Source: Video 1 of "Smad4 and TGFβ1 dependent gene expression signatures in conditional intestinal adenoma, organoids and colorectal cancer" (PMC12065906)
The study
The authors delete Apc, with or without Smad4, in mouse intestinal stem cells to produce adenomas, grow organoids from caecal adenomas in Matrigel, and test how Smad4 loss alters the response to the ligand TGF-β1.

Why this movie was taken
It is one of four live-imaging movies comparing Smad4 wild-type and Smad4-deleted adenoma organoids, untreated or treated with TGF-β1. The supplement lists Video 1 as wild-type, untreated; here "wild-type" should mean Smad4 intact but Apc deleted. The frames carry no label, and file order may not match the list, so genotype and especially treatment are unsure. Single greyscale transmitted-light panel, no fluorescent marker, 10× 0.3 NA objective. The methods give z-stacks every 15 min over 6–18 h at 37.5 °C and 5% CO2; the exact length and the start relative to any treatment are not given. No clock or scale bar is visible in the frames supplied.

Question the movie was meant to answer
Do the shape, size and appearance of adenoma organoids change over hours in culture under this condition, and if so how and when?

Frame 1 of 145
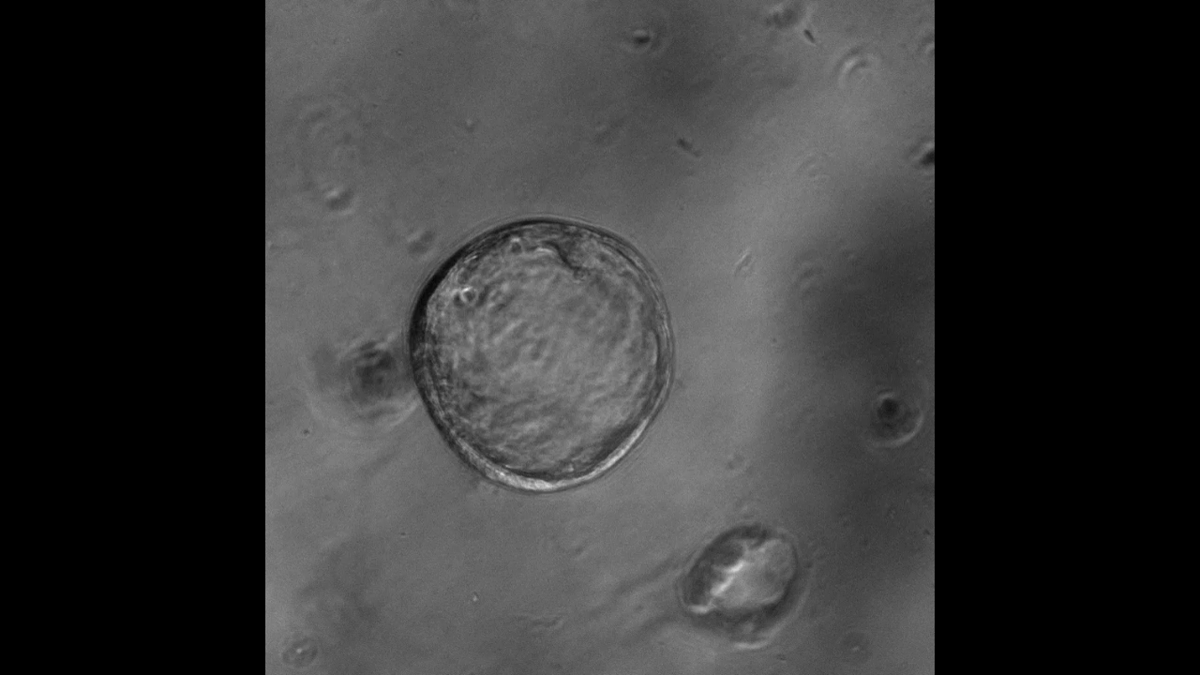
The system is a set of intestinal adenoma organoids: closed epithelial sacs embedded in Matrigel, with basal surfaces facing the gel and apical surfaces normally facing a fluid-filled lumen. Deleting Apc leaves β-catenin undegraded, so the Wnt programme stays on and the cells remain proliferative and progenitor-like. Such organoids typically grow as round cysts rather than budding into crypts. In other intestinal organoids, ion transport (including chloride secretion through CFTR) draws water into the lumen, tight junctions retain it, and the pressure stretches the wall, while division adds cells.

The experiment asks whether this architecture holds over hours. TGF-β1 signals through receptor-activated Smad2/3 partnered with Smad4 and can restrain growth or trigger death in epithelium; without added ligand, an intact cyst should mostly persist or expand. Genotype and treatment cannot be read from this frame.

At the start, the large organoid looks intact and inflated: its epithelium forms a continuous, smooth, nearly circular rim, thin relative to the broad, fairly clear interior, which suggests a sealed, pressurised lumen. A local infolding or thickening and a few small rounded bodies, possibly shed cells, interrupt the wall's even texture. A smaller neighbour has a proportionally thicker wall and smaller cavity, probably a less expanded cyst. Single-cell boundaries and polarity are not resolved.

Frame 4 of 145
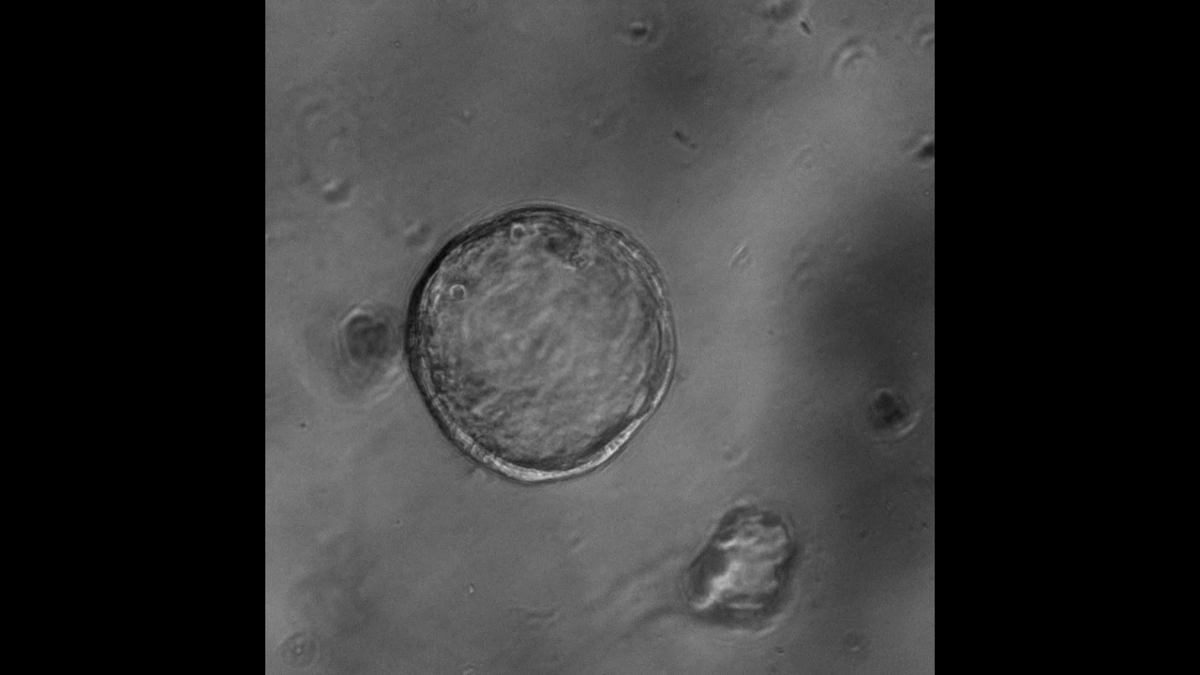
The large cyst is holding its pressure while its smaller neighbour is folding. The neighbour's smooth, oval cavity has become narrow and irregular with a scalloped inner edge, a change already under way by frame 2, and its outline is now lumpier. A partial loss of lumen fluid through a transient leak, or actomyosin contraction of the wall, could buckle the epithelium this way. Growth alone seems too fast an explanation, although rotation or a focus shift could contribute by exposing a different section.

The large organoid's rim stays continuous and its diameter is nearly unchanged, so tight junctions are probably still retaining fluid, though its upper contour is slightly less even. There, the fold has become a darker, compact clump beside the wall, perhaps a rearranging infolding or gathered shed cells; nothing here establishes cell death. The rounded bodies persist close to the epithelium. The blurred structure alongside the cyst moves farther than the general drift and sharpens, suggesting that it shifts or turns in the gel.

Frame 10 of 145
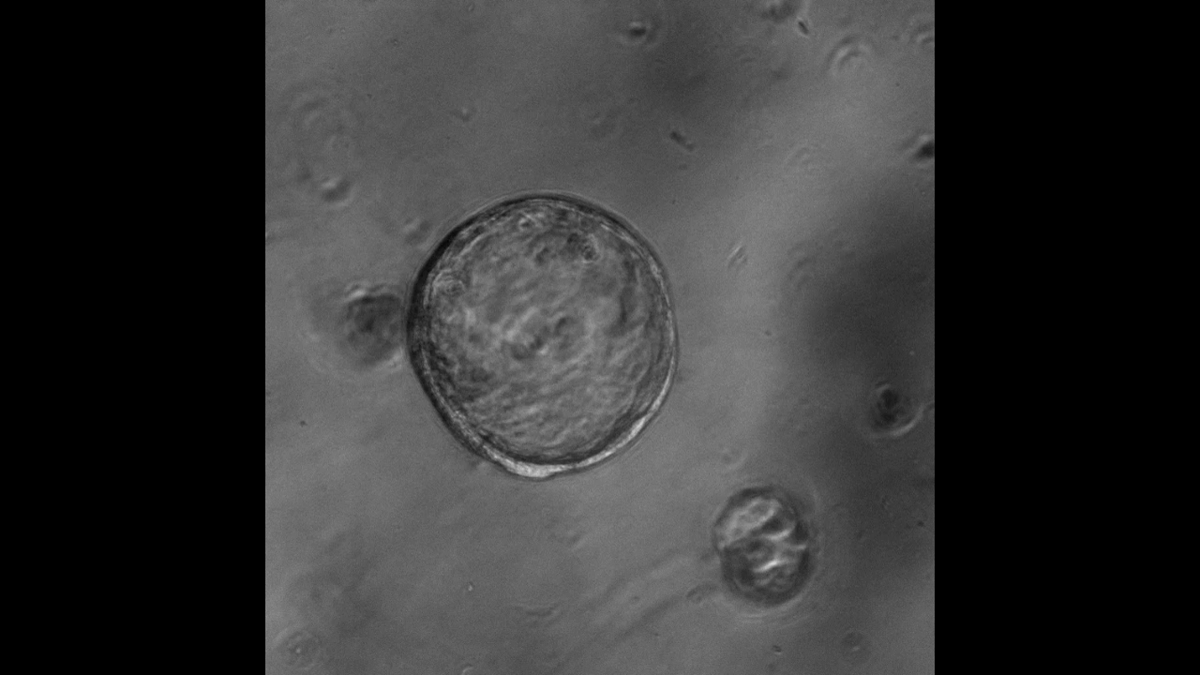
The smaller organoid appears to be moving as a unit through the gel. It shifts away from the faint linear marks beside it, its rear edge pulling in more than its front advances, and its lumpy outline becomes a compact oval. The marks stay put, so they may be a track of deformed or remodelled Matrigel, though they could be a pre-existing feature. Collective traction through integrins and actomyosin could drive this; chicken intestinal organoids in Matrigel commonly rotate and occasionally migrate [PMC6514079]. The bright folds inside reorganise at each real change, which fits turning plus contraction. This weakens my earlier leak explanation: the organoid is re-rounding, not steadily collapsing, although its smaller profile leaves some fluid loss possible.

The large cyst remains sealed and is slowly swelling. Its uneven upper contour has smoothed, and its profile has enlarged by about 3% since the previous note and 6% since the start, a little at almost every real change. That steadiness fits fluid secreted into a closed lumen faster than it escapes, although added cells could contribute. The coarser texture across its centre may be wall or luminal material coming into focus. The structure alongside also keeps shifting.

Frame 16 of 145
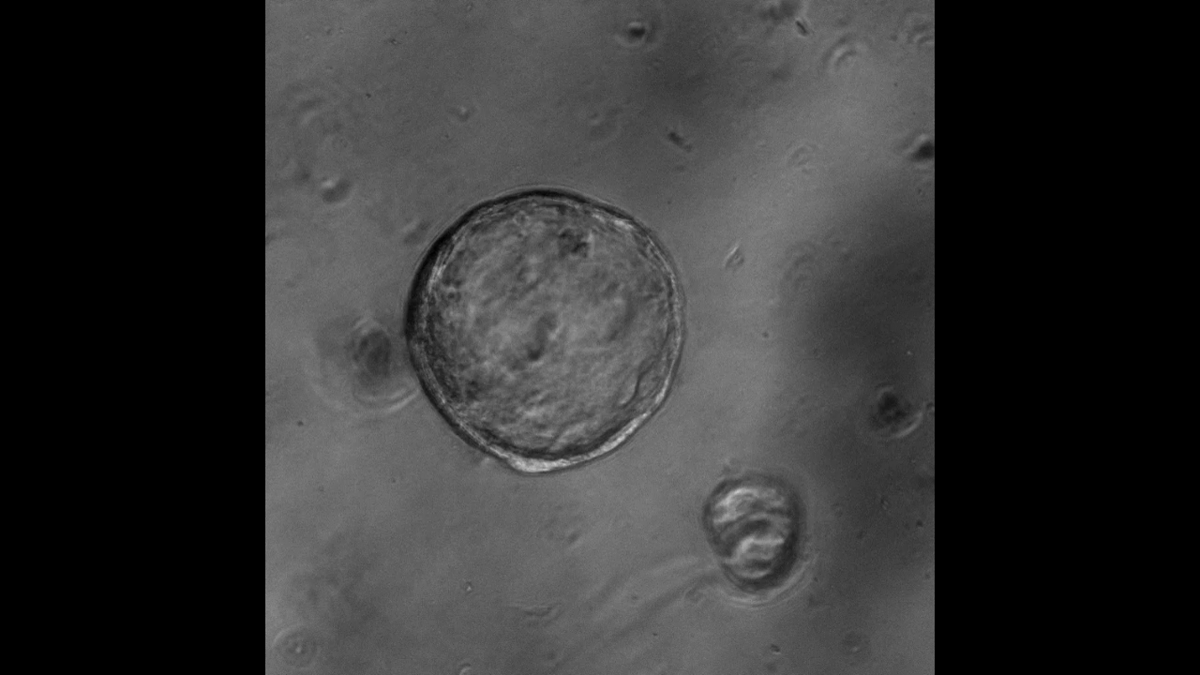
The smaller organoid keeps turning over, but it is not migrating steadily. It has reversed part of its earlier advance, edging toward the large cyst while the surrounding gel debris barely moves, so my suggestion of directed travel along a track now looks weaker. Its folds reorganise at each real change into stacked ridges while its overall size stays similar. That fits an epithelium rotating or rocking against the Matrigel, probably through integrin and actomyosin traction, better than a leak. A changing optical section could contribute.

The large cyst remains sealed and keeps swelling. It has widened by a few percent at constant height, mainly on the side facing away from the neighbouring blurred structure, which brings its profile to about 9% above its starting area. Continued secretion into a closed lumen explains this slow, steady gain best, with cell division as a possible addition; the one-sided widening suggests that part of the wall yields more easily. A short crease has appeared just inside the lower wall, perhaps a shallow epithelial fold, while some of the rounded bodies have faded, probably moved or gone out of focus.

The neighbouring structure slides along the cyst's flank, far beyond background drift, suggesting a motile small organoid or cell cluster.

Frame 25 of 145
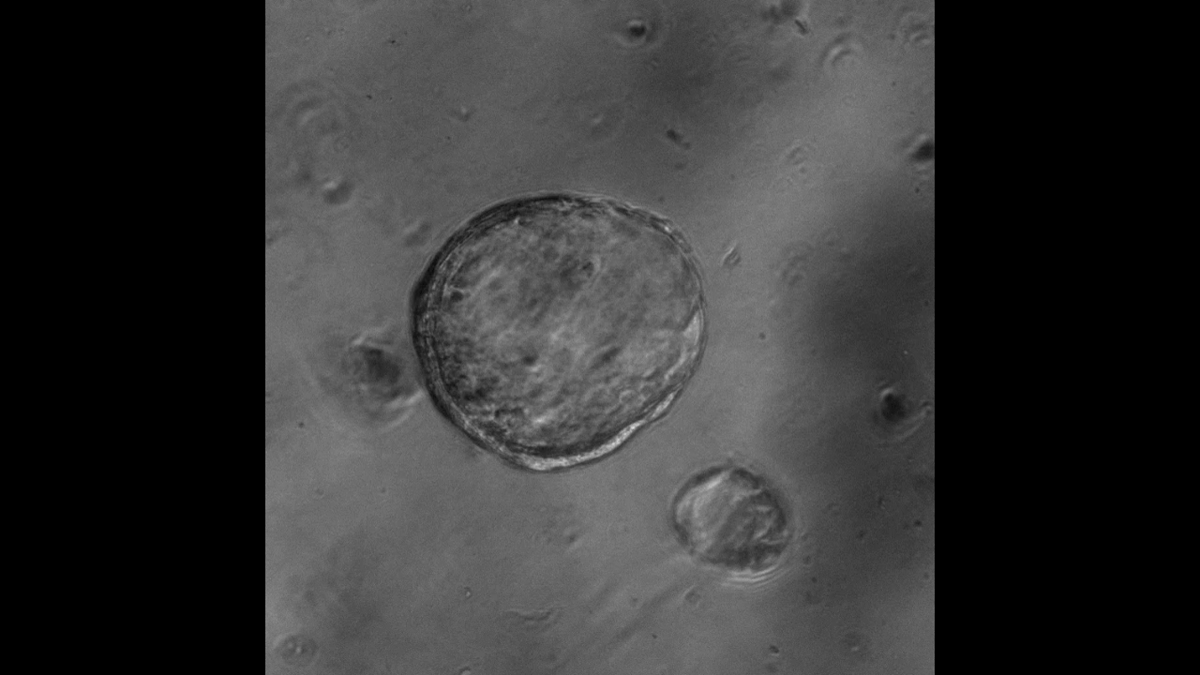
The large cyst reaches its greatest size and loses its even roundness while remaining closed. Its profile gains another 3% in area, to about 12% above the start, then stops enlarging by about frame 20. Its flank away from the blurred neighbour nevertheless keeps bulging outward as its height falls slightly, so it ends about 6% wider. Slow filling therefore gives way to reshaping, as if one part of a pressurised wall were yielding. The epithelium facing the smaller organoid flattens, then develops a shallow dent, while a thicker, lens-shaped wall segment appears beside the bulge. Uneven actomyosin tension or a local fold could cause this. A small fluid loss once swelling stops is possible, and so is rotation of a non-spherical cyst.

The smaller organoid moves closer to the cyst and turns from tall to broad. Its stacked ridges give way to a smoother pale region with folds crowded along the far side, at similar overall area. This supports rotation, possibly with partial reopening of the lumen. A visible gap separates it from the dent, so any push would have to pass through the Matrigel. The blurred neighbour also continues sliding along the cyst's opposite flank.

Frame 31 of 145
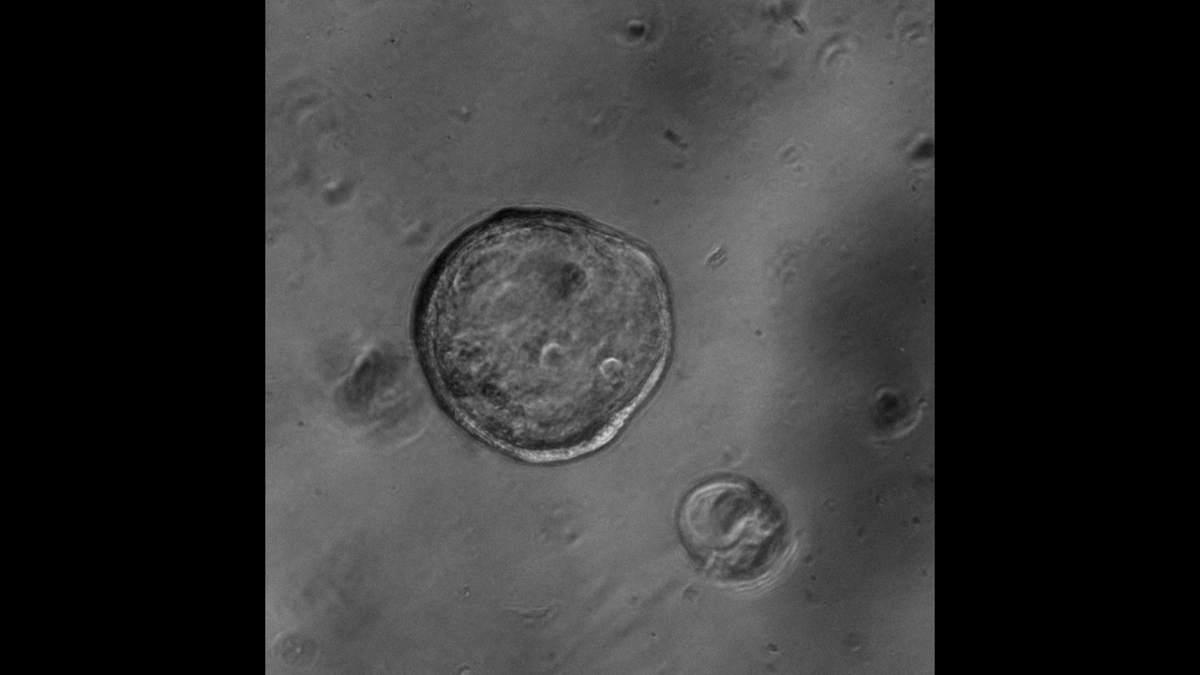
The large cyst has partly deflated. Its profile shrinks by roughly 17% in area, in width and height together, and most of the loss comes in one step right after the previous frame, followed by only slight further shrinkage. Sudden loss then stabilisation fits a brief breach or opening of junctions that vented lumen fluid and resealed, though no rupture site or outflow is visible. Debris in the gel beside the former bulge is drawn inward while more distant debris barely moves, so the cyst really recoiled, rather than simply being viewed at another focal plane. The wall facing the smaller organoid looks thicker and its dent is shallower, as expected if stretched epithelium relaxes, perhaps with actomyosin contraction. The earlier bulging may therefore have preceded this leak.

Two rounded bodies become distinct late, possibly shed cells in the lumen; death is not established. The smaller organoid rounds up around a pale, crescent-shaped cavity and a curved internal fold at similar size, again fitting rotation, with partial reopening of its lumen possible.

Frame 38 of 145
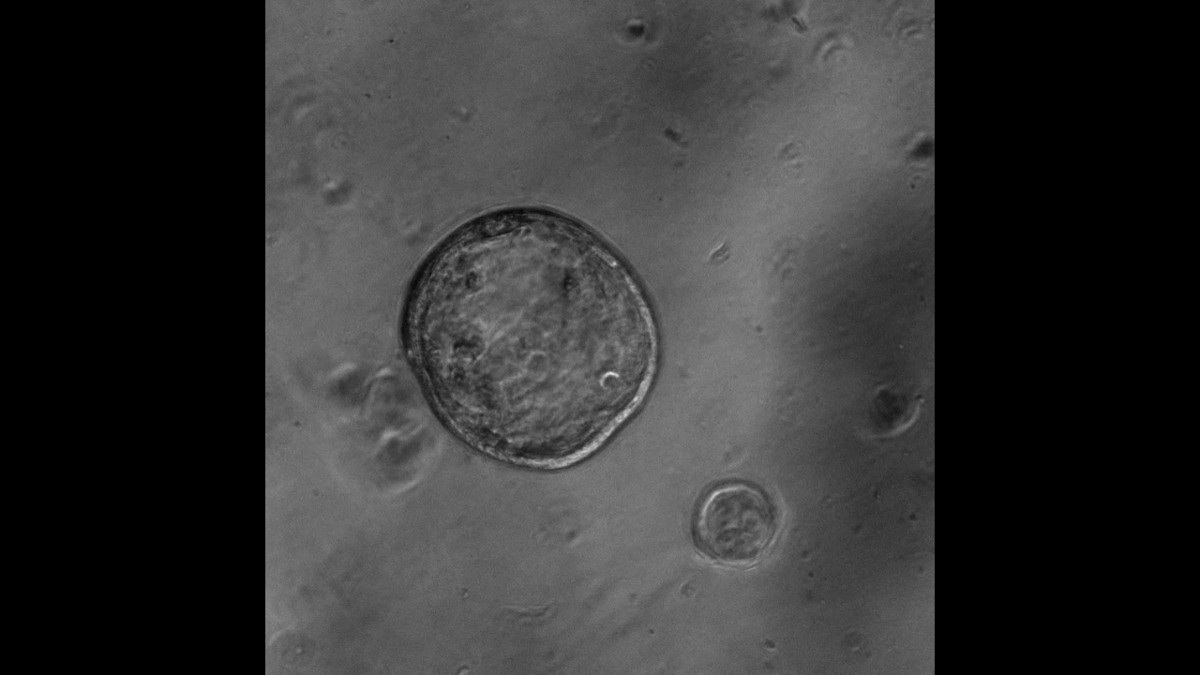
The smaller organoid contracts abruptly: its profile loses roughly a third or more of its area, mostly in one step just after the previous frame. Its outline is first uneven, with a blunt point toward the large cyst, then rounds up around a compact, textured interior with little clear cavity. Venting of lumen fluid followed by actomyosin re-rounding would explain this, so a leak, which I had played down, is plausible again. Nearby gel debris shows no clear recoil, however, so rotation or movement out of the focal plane could account for part of the loss.

The large cyst holds its reduced size without clear refilling. Its angular shoulder smooths and the dent facing the smaller organoid becomes shallower, suggesting that wall tension is evening out around a resealed lumen. It also shifts slightly toward the blurred neighbour while the gel stays nearly still. Dark bodies sharpen beside its wall, possibly shed cells or folds. The neighbour slides farther along the flank and now looks two-lobed, perhaps turning or two adjacent clusters.

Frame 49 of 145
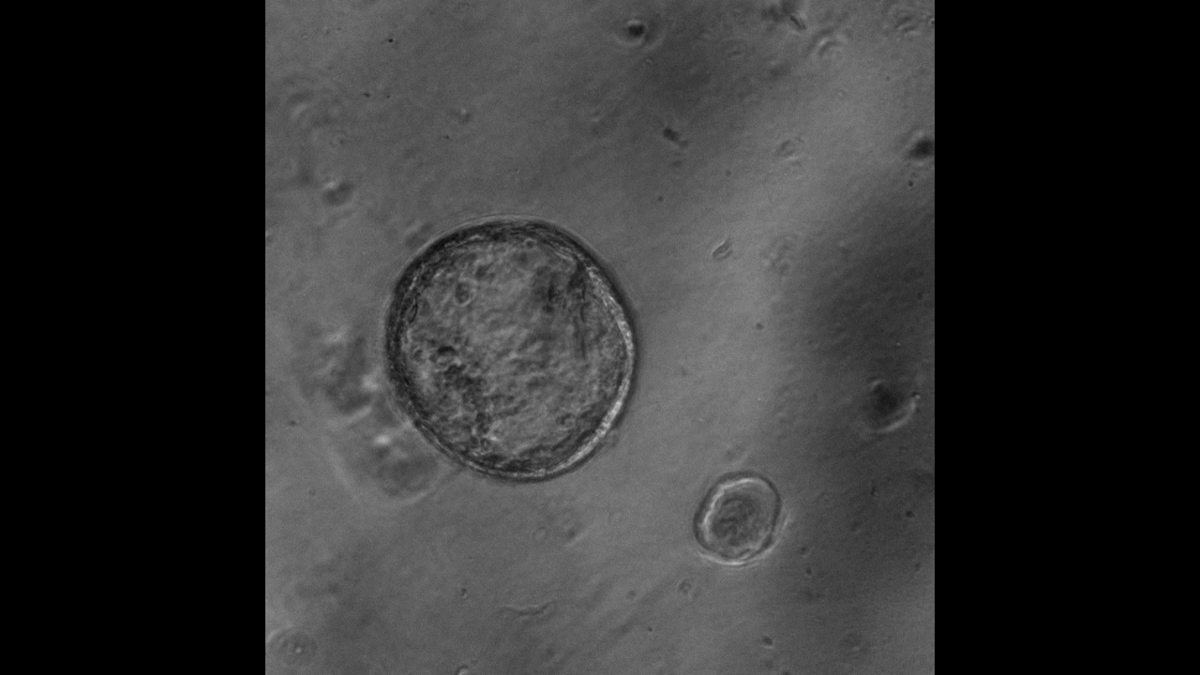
The large cyst is now moving as a unit and remodelling its wall without refilling. It shifts gradually toward the blurred neighbour by almost a tenth of its diameter, with leading and trailing edges travelling together, while nearby gel debris barely moves. Traction on Matrigel, perhaps with rotation, therefore explains this better than another sudden leak. Its height is constant and its width only slightly smaller, so the lumen has probably resealed but shows no net fluid gain. The flattened wall facing the smaller organoid rounds out, consistent with tension evening out.

Inside, the crescent-edged body vanishes from view between frames 42 and 43, and the dark patch near the neighbour spreads irregularly. A crease also develops inside the opposite wall. Slackened epithelium may be folding, or shed cells gathering; rotation would also bring different wall regions into focus. Death remains unproven.

The smaller organoid stays compact, turning from round to a tilted oval around a dense core, with no clear recovery of its lost area. The neighbour's lobes reorganise as the cyst edges against or over them.

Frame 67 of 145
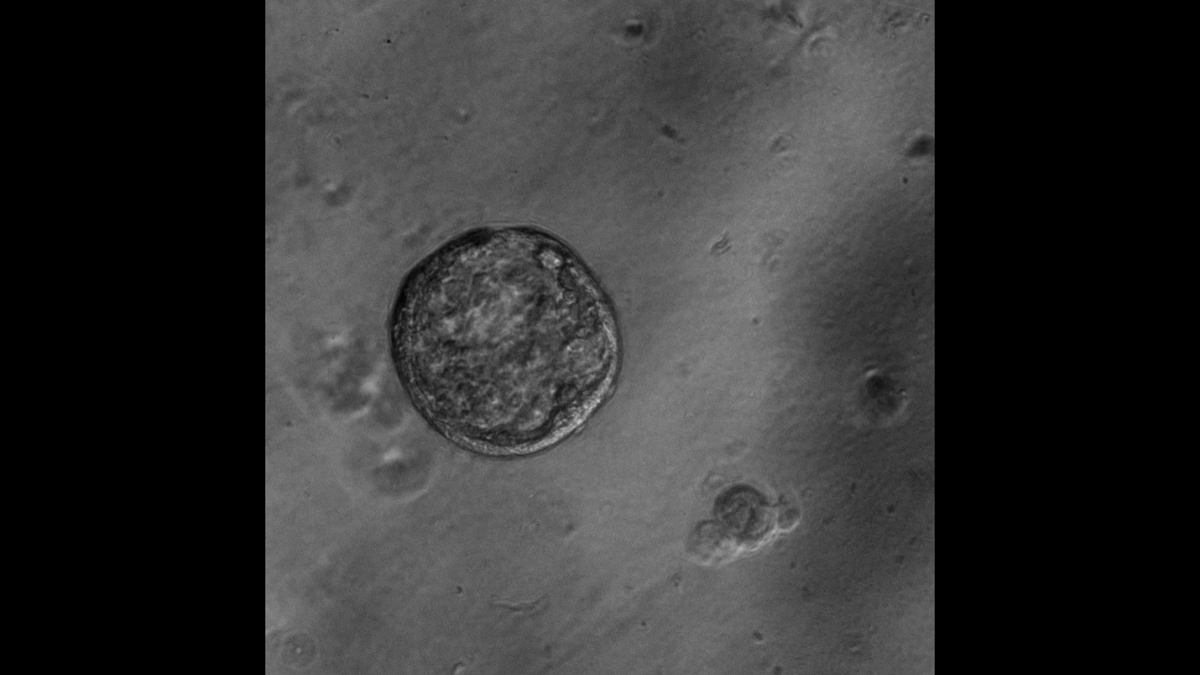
The large cyst has refilled and then vented again, completing a second swell-and-collapse cycle. Its profile expands steadily by about 13%, still rising up to frame 61, then loses 15% of its area in the next real change, 22% by 64 and nearly 28% by 67. Gradual filling suggests that the earlier breach resealed and that ion transport still drew water into the lumen. The abrupt onset fits junctions opening under pressure, as I inferred for the first collapse, though again no rupture site is visible. Unlike that collapse, this one does not stop after a single step, so the leak has probably stayed open. As stretch is released, the wall facing the smaller organoid thickens and its inner edge becomes scalloped, while the interior looks denser. The cyst ends smaller than it began this interval.

The smaller organoid is losing its integrity. Its wall blisters and its outline frays by frame 52, a rounded protrusion appears by 58, and by 67 a second, larger pale lobe has emerged in one step beside the dark core. Blebbing, cell extrusion or epithelial breakdown is likelier than the simple re-rounding I favoured, but death is unproven without a marker.

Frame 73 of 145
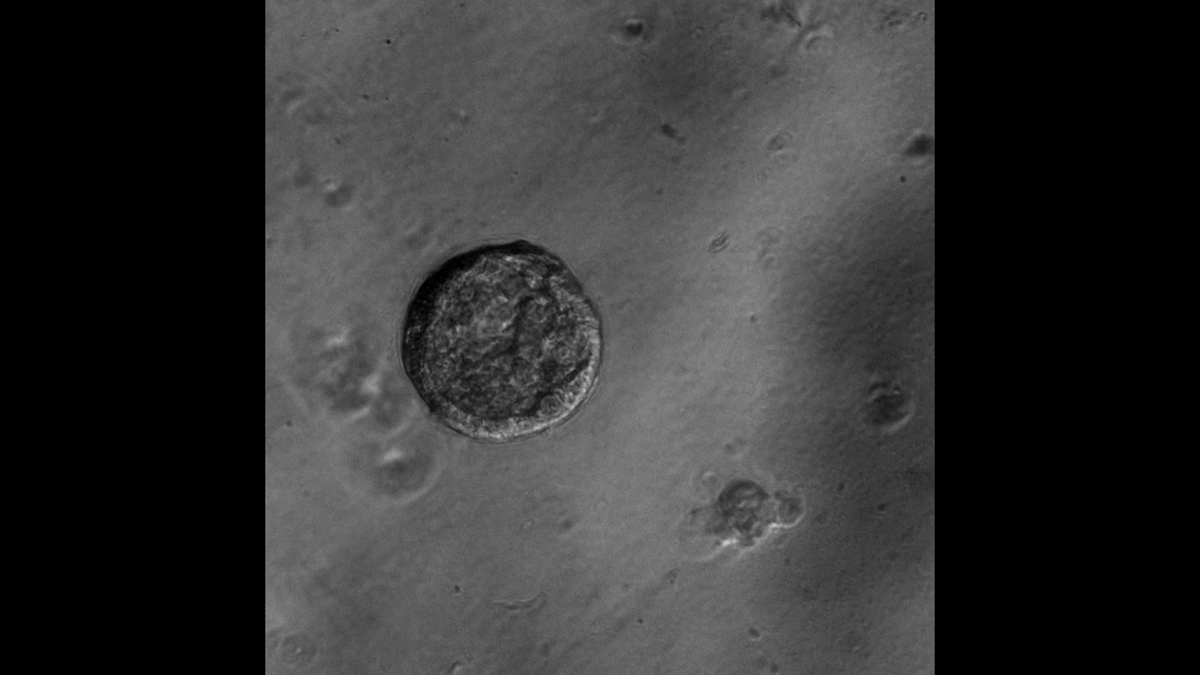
The large cyst keeps deflating instead of settling at a new size. Its profile loses about a quarter of its area, more than half of that in the first step and the rest in two smaller ones, while it stays almost circular around nearly the same centre. The leak has therefore probably not resealed, or the wall is still squeezing fluid out through actomyosin contraction; fluid absorption is possible too.

As surface stretch falls, the epithelium thickens into a broad, granular band on the side facing the smaller organoid, probably because its cells regain height. The inner edge stays scalloped, and a small peak forms on the outer contour. The denser interior fits wall folding and crowded luminal cells, not necessarily death.

The smaller organoid deteriorates further: one pale lobe fades into diffuse remnants, while the opposite lobe remains rounded beside the shrinking core. Lysis or dispersal seems likely, though the lobe could have left focus. The blurred neighbours stay put.

